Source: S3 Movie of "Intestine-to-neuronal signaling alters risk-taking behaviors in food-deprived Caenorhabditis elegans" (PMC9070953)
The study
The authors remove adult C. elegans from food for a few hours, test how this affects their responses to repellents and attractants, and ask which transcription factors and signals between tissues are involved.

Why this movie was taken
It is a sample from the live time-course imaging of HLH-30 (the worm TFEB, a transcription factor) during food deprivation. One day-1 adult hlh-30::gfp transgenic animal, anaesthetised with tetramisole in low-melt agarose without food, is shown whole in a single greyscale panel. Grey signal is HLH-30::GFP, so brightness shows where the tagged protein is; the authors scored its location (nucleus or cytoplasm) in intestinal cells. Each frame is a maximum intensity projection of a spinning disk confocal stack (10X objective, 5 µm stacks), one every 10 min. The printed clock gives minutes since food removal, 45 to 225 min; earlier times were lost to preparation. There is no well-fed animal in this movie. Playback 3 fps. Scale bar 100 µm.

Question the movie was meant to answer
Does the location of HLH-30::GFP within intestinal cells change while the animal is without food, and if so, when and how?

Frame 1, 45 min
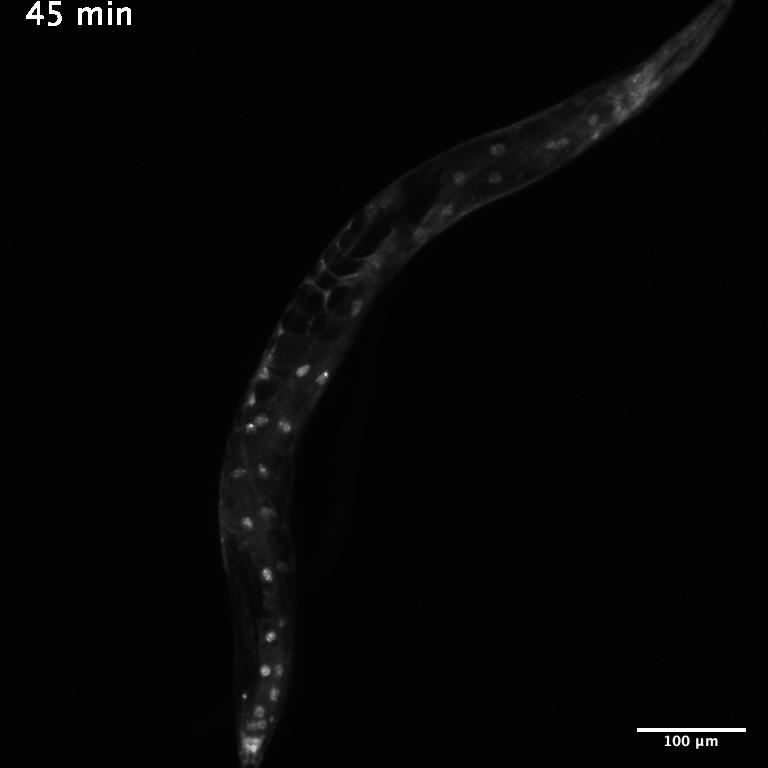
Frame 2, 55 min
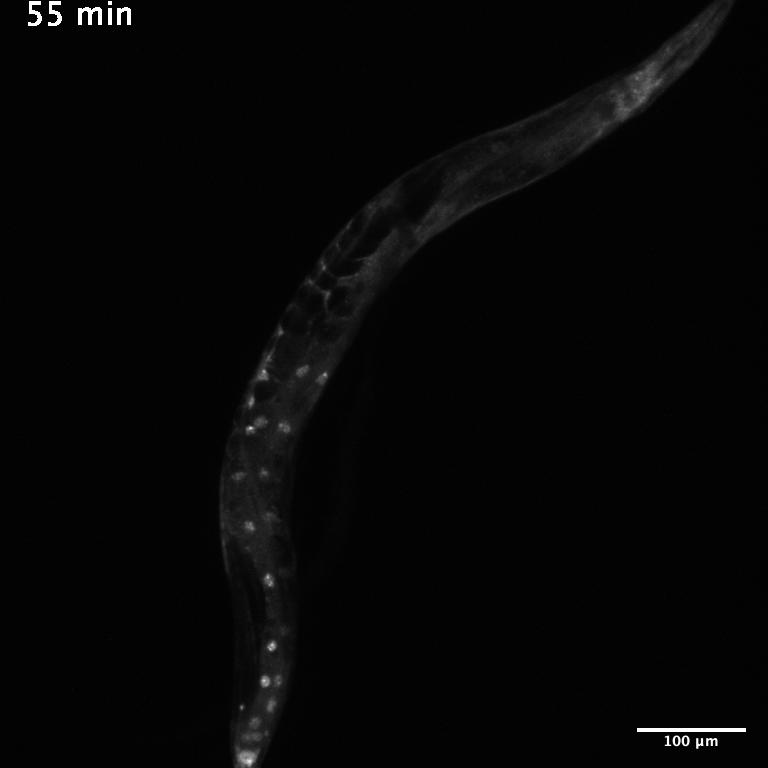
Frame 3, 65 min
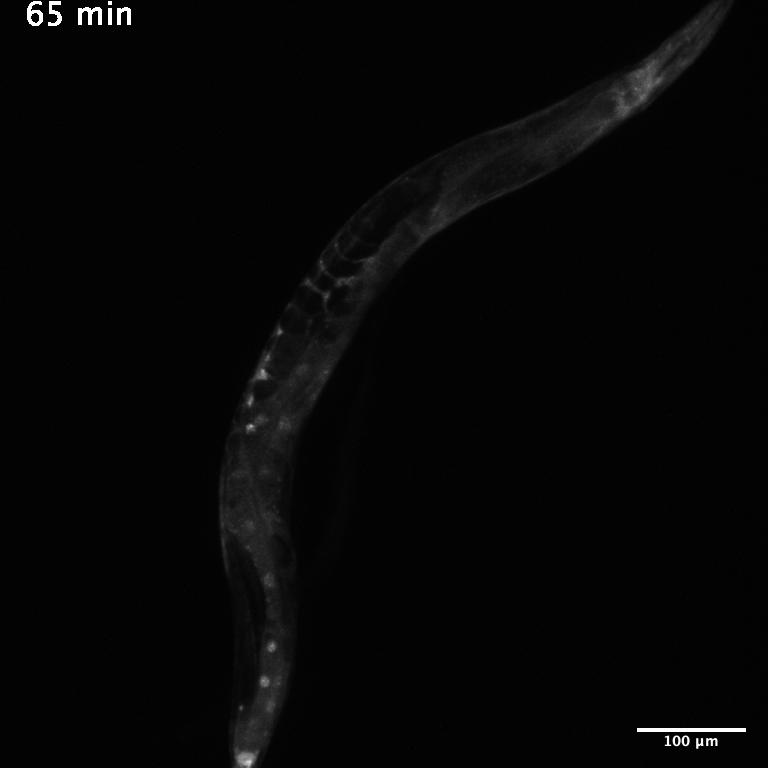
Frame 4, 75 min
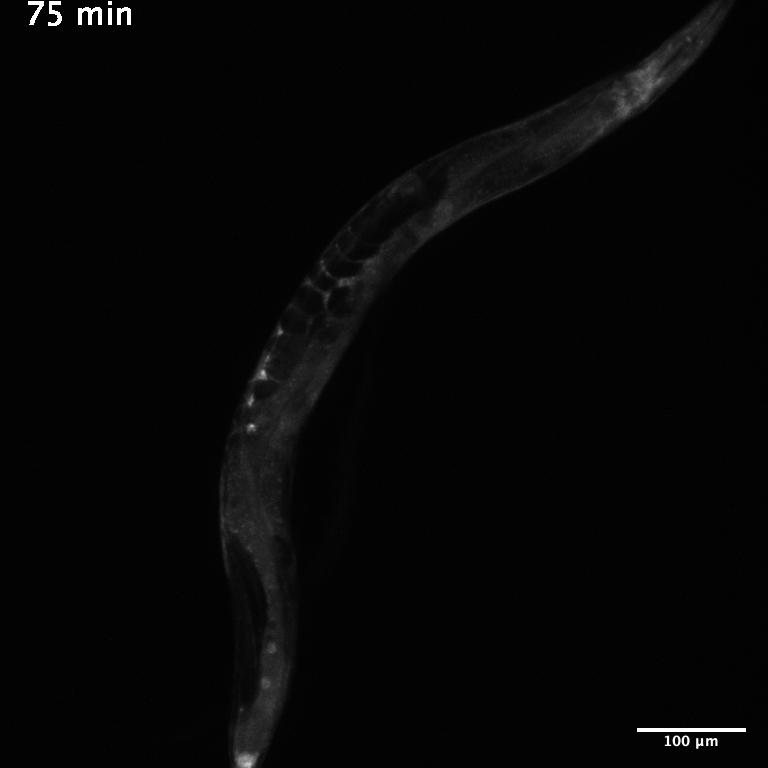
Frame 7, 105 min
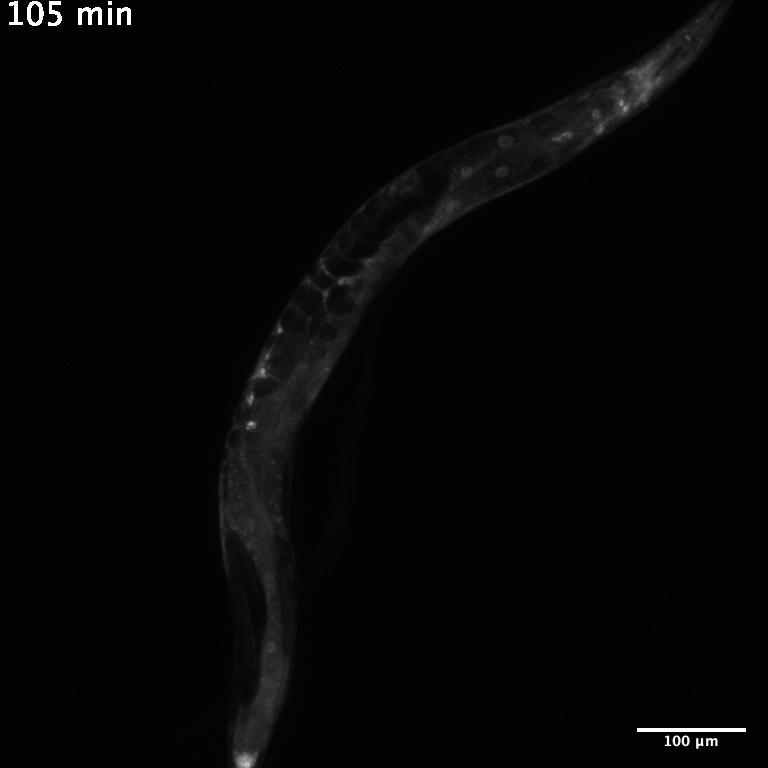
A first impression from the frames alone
HLH-30 enters gut nuclei in repeated, shrinking pulses during continuous food absence. Frames: most gut nuclei are enriched at 45 min, nearly all are empty by 75 min, most refill by 125-135 min, most outside the posterior gut empty again by 165-185 min, and a few partly refill from 195-225 min. Most mid-body and posterior nuclei refill less than at 45 min, and the third entry is weaker still. Established: fasting is expected to favour nuclear TFEB/HLH-30. Inference: repeated reversal suggests delayed negative feedback, for example autophagy releasing nutrients that restore TOR activity, or export driven by HLH-30 targets. Repeated blue-light exposure, tetramisole or mounting stress could also drive it. There are fewer than three cycles in one animal, so this is pulsing and not a proven oscillator.

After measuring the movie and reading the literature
Starvation switch enters gut nuclei twice, in sequence
In one food-deprived, immobilised worm, a starvation-response protein left the nuclei of 22 tracked gut cell nuclei, returned to all 22 about an hour later and partly left again, with one end of the gut changing roughly 30-40 minutes before the other; the cause is untested.

The cause cannot be tested with this material: one anaesthetised, embedded animal, no mounted fed control, one light schedule.

What is seen is solid. HLH-30, the worm TFEB, is expected to sit in gut nuclei when food is missing. At 45 min without food all 22 tracked intestinal nuclei are brighter than their cytoplasm. By 65-105 min, depending on position, nearly all are near the level of random cytoplasm. All 22 then refill, peaking at 125-175 min, and partly drain again. A third rise after 185 min exceeds 0.2 in 8 of 22 and is clear by eye in 3. Nuclei were chosen because they were visible in both pulses, so the count is of tracked nuclei only.

Imaging faults do not explain this. Bright cells beside the gut that do not pulse keep their brightness, although their ratio to surroundings drifts down; body mean and registration are stable. Cytoplasm rises and falls opposite to nuclei clearly only in the lower gut, and not on the second exit, so transport is likely but not proved everywhere.

The pulses are staggered. Upper-right nuclei refill at 87-103 min, lower ones at 119-131 (rho 0.89 over 22 nuclei), and exits follow the same order. Inside each of the three regions the order is not significant, so regional timing is shown and a travelling wave is not. Which end is the head is unlabelled.

'Shrinking' holds for 14 of 15 mid and lower nuclei but only 2 of 7 upper-right ones, and 'empty again' is too strong: 18 of 22 stay above the floor at 185 min, some because of puncta.

Delayed feedback is plausible: TFEB shuttles continuously with TOR-controlled export, and nutrient-deprived HeLa cells show a rise, fall and second rise. Mounting stress is nearly as plausible: time-lapse animals look more often nuclear at 45 min than static ones at 1 h. Light is less so, since cells exposed together respond at different times.

The paper calls localisation 'dynamic'. Fig 4H plots re-entry in a cohort of three animals and small rises in one of five; the cohort of six shows none. It does not describe re-entry or regional order. Its fully-nuclear score gains no animal at 125-145 min, so partial pulses like this probably go uncounted (inference).

Re-entry is therefore partly in the source and has a mammalian relative. What is left as new is its staggered timing along one intact gut. The deciding experiment is per-nucleus tracking in many mounted fed and fasted worms at two light doses.

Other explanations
1. Mounting, tetramisole, agarose or oxygen stress is the main driver of at least one pulse: about 35%. For: immobilised throughout; fully nuclear animals are about 0.6-0.83 at 45 min in the time lapse, about 0.27 at 1 h in static plates (values read from the plots, different times). Against: static 1 h plates also shift to the nucleus; a second entry is not simply predicted. Untested.
2. Light from repeated imaging: about 15%. For: no unexposed control; puncta accumulate. Against: regular imaging; the first nuclear state precedes the movie; cells lit together respond up to about 40 min apart. Untested.
3. Focus, gain, bleaching or movement: <3%.
4. Food-independent spontaneous pulsing: about 15%. Fully nuclear fed animals are rare in Fig 4G, which does not exclude brief pulses. Untested.
5. True oscillator: <10%; under three cycles and the third entry clear in only 3/22 nuclei.
6. For the order: regional difference in threshold or nutrient store rather than a spreading signal. Not separable here, and favoured by the lack of order within groups.
These are not exclusive, so figures need not sum to 100%.

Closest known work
Nearest: PMC4896000 (opened, passages): TFEB in nutrient-deprived HeLa; mean nuclear/cytoplasmic ratio 1.2 to 1.7 at 1 h, 1.3 by 5 h, 1.6 at 15 h, with homeostatic limits proposed. Same: transient entry, fall and second rise without refeeding. Different: slower, population data, cultured cells, no organ. What is left as new: two entries followed nucleus by nucleus in one intact gut within 3 h, and their staggered timing between gut regions.
PMC9070953 (opened): the source; 'dynamic', cohort-level re-entry only.
PMC6098152 (opened, passages): TFEB shuttles continuously with mTOR/CRM1 export; nuclear-to-cytosol within 20 min on refeeding. A fast enough mechanism; no starvation pulses in the passages read.
PMC7188304 (opened, passages): cites HLH-30 nuclear entry in starved adults; no adult time course in the passages read.
PMC5991088 (opened, passages): XPO-1 loss enriches nuclear HLH-30.
PMC13684650 (opened, passages): heat shock drives HLH-30 entry independently of nutrient pathways.
PMC13675006 (opened, passages): gut regions differ in fasting translatomes; HLH-30 wave not mentioned in passages found.
PMC1403811 (abstract opening only): long-term starvation returns DAF-16 to the cytoplasm.
PMC3720247 (abstract opening only): anterior-to-posterior wave of intestinal cell death; different event.

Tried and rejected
Checks failed (library argument; no output) and were replaced by a check. Automatic detection gave 137-150 spots per frame, trough frame included, so nuclei were picked by eye; this favours nuclei visible in both pulses, so 22/22 is of tracked nuclei, not of all gut nuclei. Tracking to frame 1 missed by up to 8 px; frame 1 positions were set by hand. Lags in a check use the upper-right mean as reference and interpolate 10-min frames. Rejected: focus, bleaching, gain. Orientation is not labelled; the upper-right end looks more like the head, uncertain, so direction is given by image end. Searches for FOXO/DAF-16 pulses returned none, which does not prove absence. The last search was refused. No further test could be run on the cause or on a second animal.

